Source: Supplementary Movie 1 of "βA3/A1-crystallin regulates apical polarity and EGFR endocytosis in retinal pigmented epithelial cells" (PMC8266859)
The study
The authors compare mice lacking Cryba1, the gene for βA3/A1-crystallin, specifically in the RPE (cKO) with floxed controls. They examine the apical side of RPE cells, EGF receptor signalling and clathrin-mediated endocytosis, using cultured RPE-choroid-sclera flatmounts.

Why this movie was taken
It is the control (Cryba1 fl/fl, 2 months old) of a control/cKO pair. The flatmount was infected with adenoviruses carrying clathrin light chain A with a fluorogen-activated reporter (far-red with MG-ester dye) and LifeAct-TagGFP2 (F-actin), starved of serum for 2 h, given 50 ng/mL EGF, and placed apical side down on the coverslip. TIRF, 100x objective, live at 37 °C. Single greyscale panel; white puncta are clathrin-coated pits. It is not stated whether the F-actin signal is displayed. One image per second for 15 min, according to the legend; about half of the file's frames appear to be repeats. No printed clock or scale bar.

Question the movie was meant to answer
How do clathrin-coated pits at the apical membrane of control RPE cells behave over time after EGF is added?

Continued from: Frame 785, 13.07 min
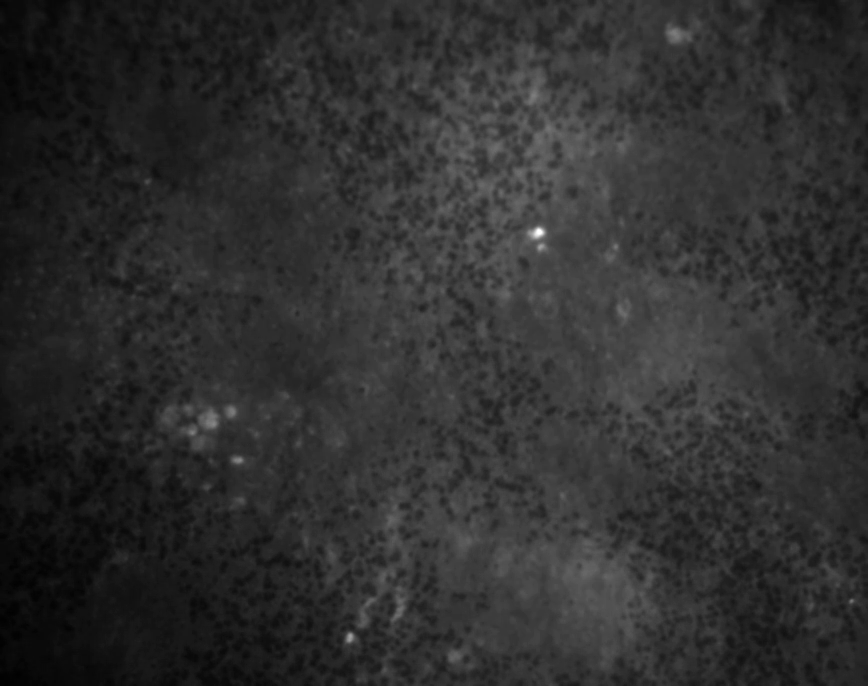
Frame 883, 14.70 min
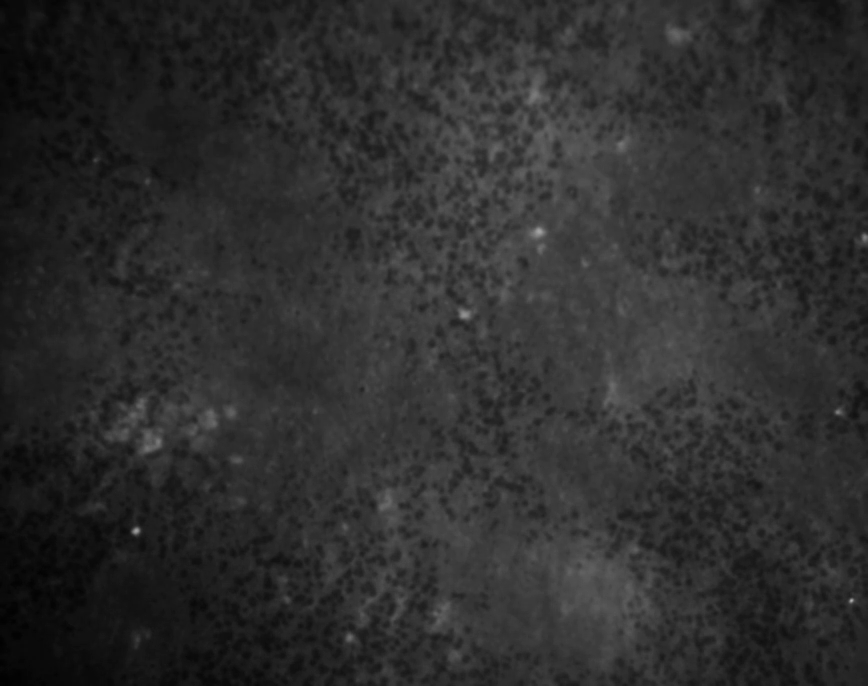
The RPE cells bring a broad patch of signal into the illuminated layer while only a few small coats form. At the end of the blurred row, mottled signal begins to rise soon after 14.0 min and grows steadily for about 40 seconds into a bright, irregular patch threaded between dark granules by 14.70 min, with one part below gaining fastest at the end. A progressive rise over so wide an area fits folded apical membrane settling onto the coverslip at several points better than many pits assembling together, although a cluster of endosomes or displayed F-actin could look similar. The neighbouring blurred bodies barely change, so a field-wide focus shift is unlikely.

Elsewhere, a compact body among melanosomes and a larger one beyond the beaded chain are both present by 13.88 min, then fade in place, as does the brightest body from 13.07 min. Bleaching, uncoating or withdrawal could each contribute. A punctum below the new patch, bright within several seconds of 14.0 min and still bright at 14.70 min, is a candidate pit, but its abrupt onset also fits an arriving carrier. At least two older isolated puncta persist. Nearly 15 minutes in, coat behaviour remains asynchronous, with no visible EGF-linked wave.

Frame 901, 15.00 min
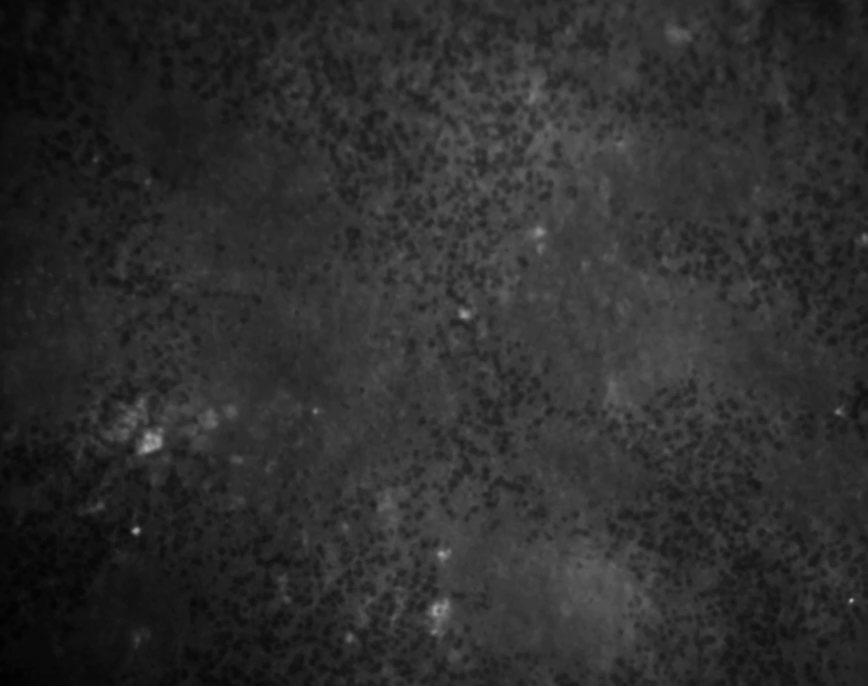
The RPE cells end the recording still starting what looks like a clathrin coat. In a smooth, granule-poor area beside the blurred row, a barely visible punctum at 14.70 min strengthens steadily, without moving, through 15.00 min. That gradual rise over about 18 seconds fits coat assembly at one pit better than a carrier's sudden arrival, but the movie stops before its fate is known.

Larger structures behave differently. At the edge of the lower hazy zone, a body brightens around a dark centre by 14.85 min, and a compact body appears abruptly nearby at 14.90 min; carriers arriving or membrane touching down would both fit. In the broad patch, the lower body keeps brightening to the end while the mottled part above levels off. Its parts therefore follow different courses, as several local contacts or carriers would.

The punctum below the patch persists, as do a few isolated ones. Control cells thus keep mixed, unsynchronized coats to the end, but an EGF effect or a role for βA3/A1-crystallin needs a baseline and the cKO comparison.

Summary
RPE cells take up apical cargo by assembling clathrin on membrane, bending it into pits, cutting these free and shedding the coat. At 0.00 min the cells already carry many compact clathrin puncta and irregular clusters among melanosomes. A typical one of these keeps about half its contrast at 1.13 min and under a third at 3.03 min, through coat turnover, bleaching or both. One punctum rises, plateaus and disappears between about 1.33 and 3.0 min, the most complete candidate pit cycle, but its site lights up again just after 3.80 min. Others last only seconds, and some persist for minutes.

From about 4.8 min, larger bodies, arcs and a branching chain light up abruptly and mostly fade in place. Endosomes or clustered carriers, or apical folds touching the coverslip, could produce them. Diffuse signal rises in one region after another, probably as membrane settles closer. Small coats become sparse, helped by a slight field-wide softening from about 8.3 min, yet one strengthens gradually from 14.70 to 15.00 min. The cells show no synchronized wave of coat assembly.

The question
Partly. Control RPE cells carry a mixed, unsynchronized clathrin population after EGF. Some coats are brief, one candidate cycle lasts roughly 75 to 95 seconds, close to the 62±16 s of pits in other cells (PMC2731173), and others persist. Bright structures that appear after the start, pits and larger bodies together, typically stay above half their peak for about 54 seconds (57 measured). In the companion cKO recording that time is about 230 seconds (40 measured), and about a fifth of the initial puncta still keep over half their brightness at the end, against about 1% here. Most cKO puncta also lose contrast in the first minutes, so that early loss is not special to controls and may be largely bleaching. The contrast fits clathrin leaving the apical surface more readily in control cells. It rests on one recording per genotype with unknown matching of illumination and contact. The movie cannot show what EGF changed, because it has no pre-EGF baseline or labelled receptor, nor confirm scission. A role for βA3/A1-crystallin needs tracked lifetimes from several animals.

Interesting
First, large structures repeatedly light up near the same places, including the blurred row and branching chain. They could mark endosome delivery sites or folded apical membrane. I am confident they appear, but not what they are. Separate clathrin and F-actin channels, endosome and membrane markers, and paired TIRF and confocal imaging would distinguish these.

Second, a punctum near the upper-left melanosomes never disappears for 15 minutes, and it regains brightness between about 2 and 5.5 min before declining. A coat that only bleached would not recover, so clathrin may be exchanging on a stable plaque or a budding site may be reused; closer contact is also possible. I am confident it persists, less sure why. Continuous tracking with dynamin and photobleaching recovery would separate slow exchange from repeated budding.

Third, haze rises in sequence: one zone from about 4.5 to 6.8 min, a second from 6.4 to 8.0 min, a third among melanosomes from 9.3 to 11.0 min. Each then declines, without a matching crop of puncta. Apical membrane may be meeting the coverslip region by region, or the tissue may be settling passively. I am confident of the order but not the cause. A membrane dye and reflection imaging of contact would test this.

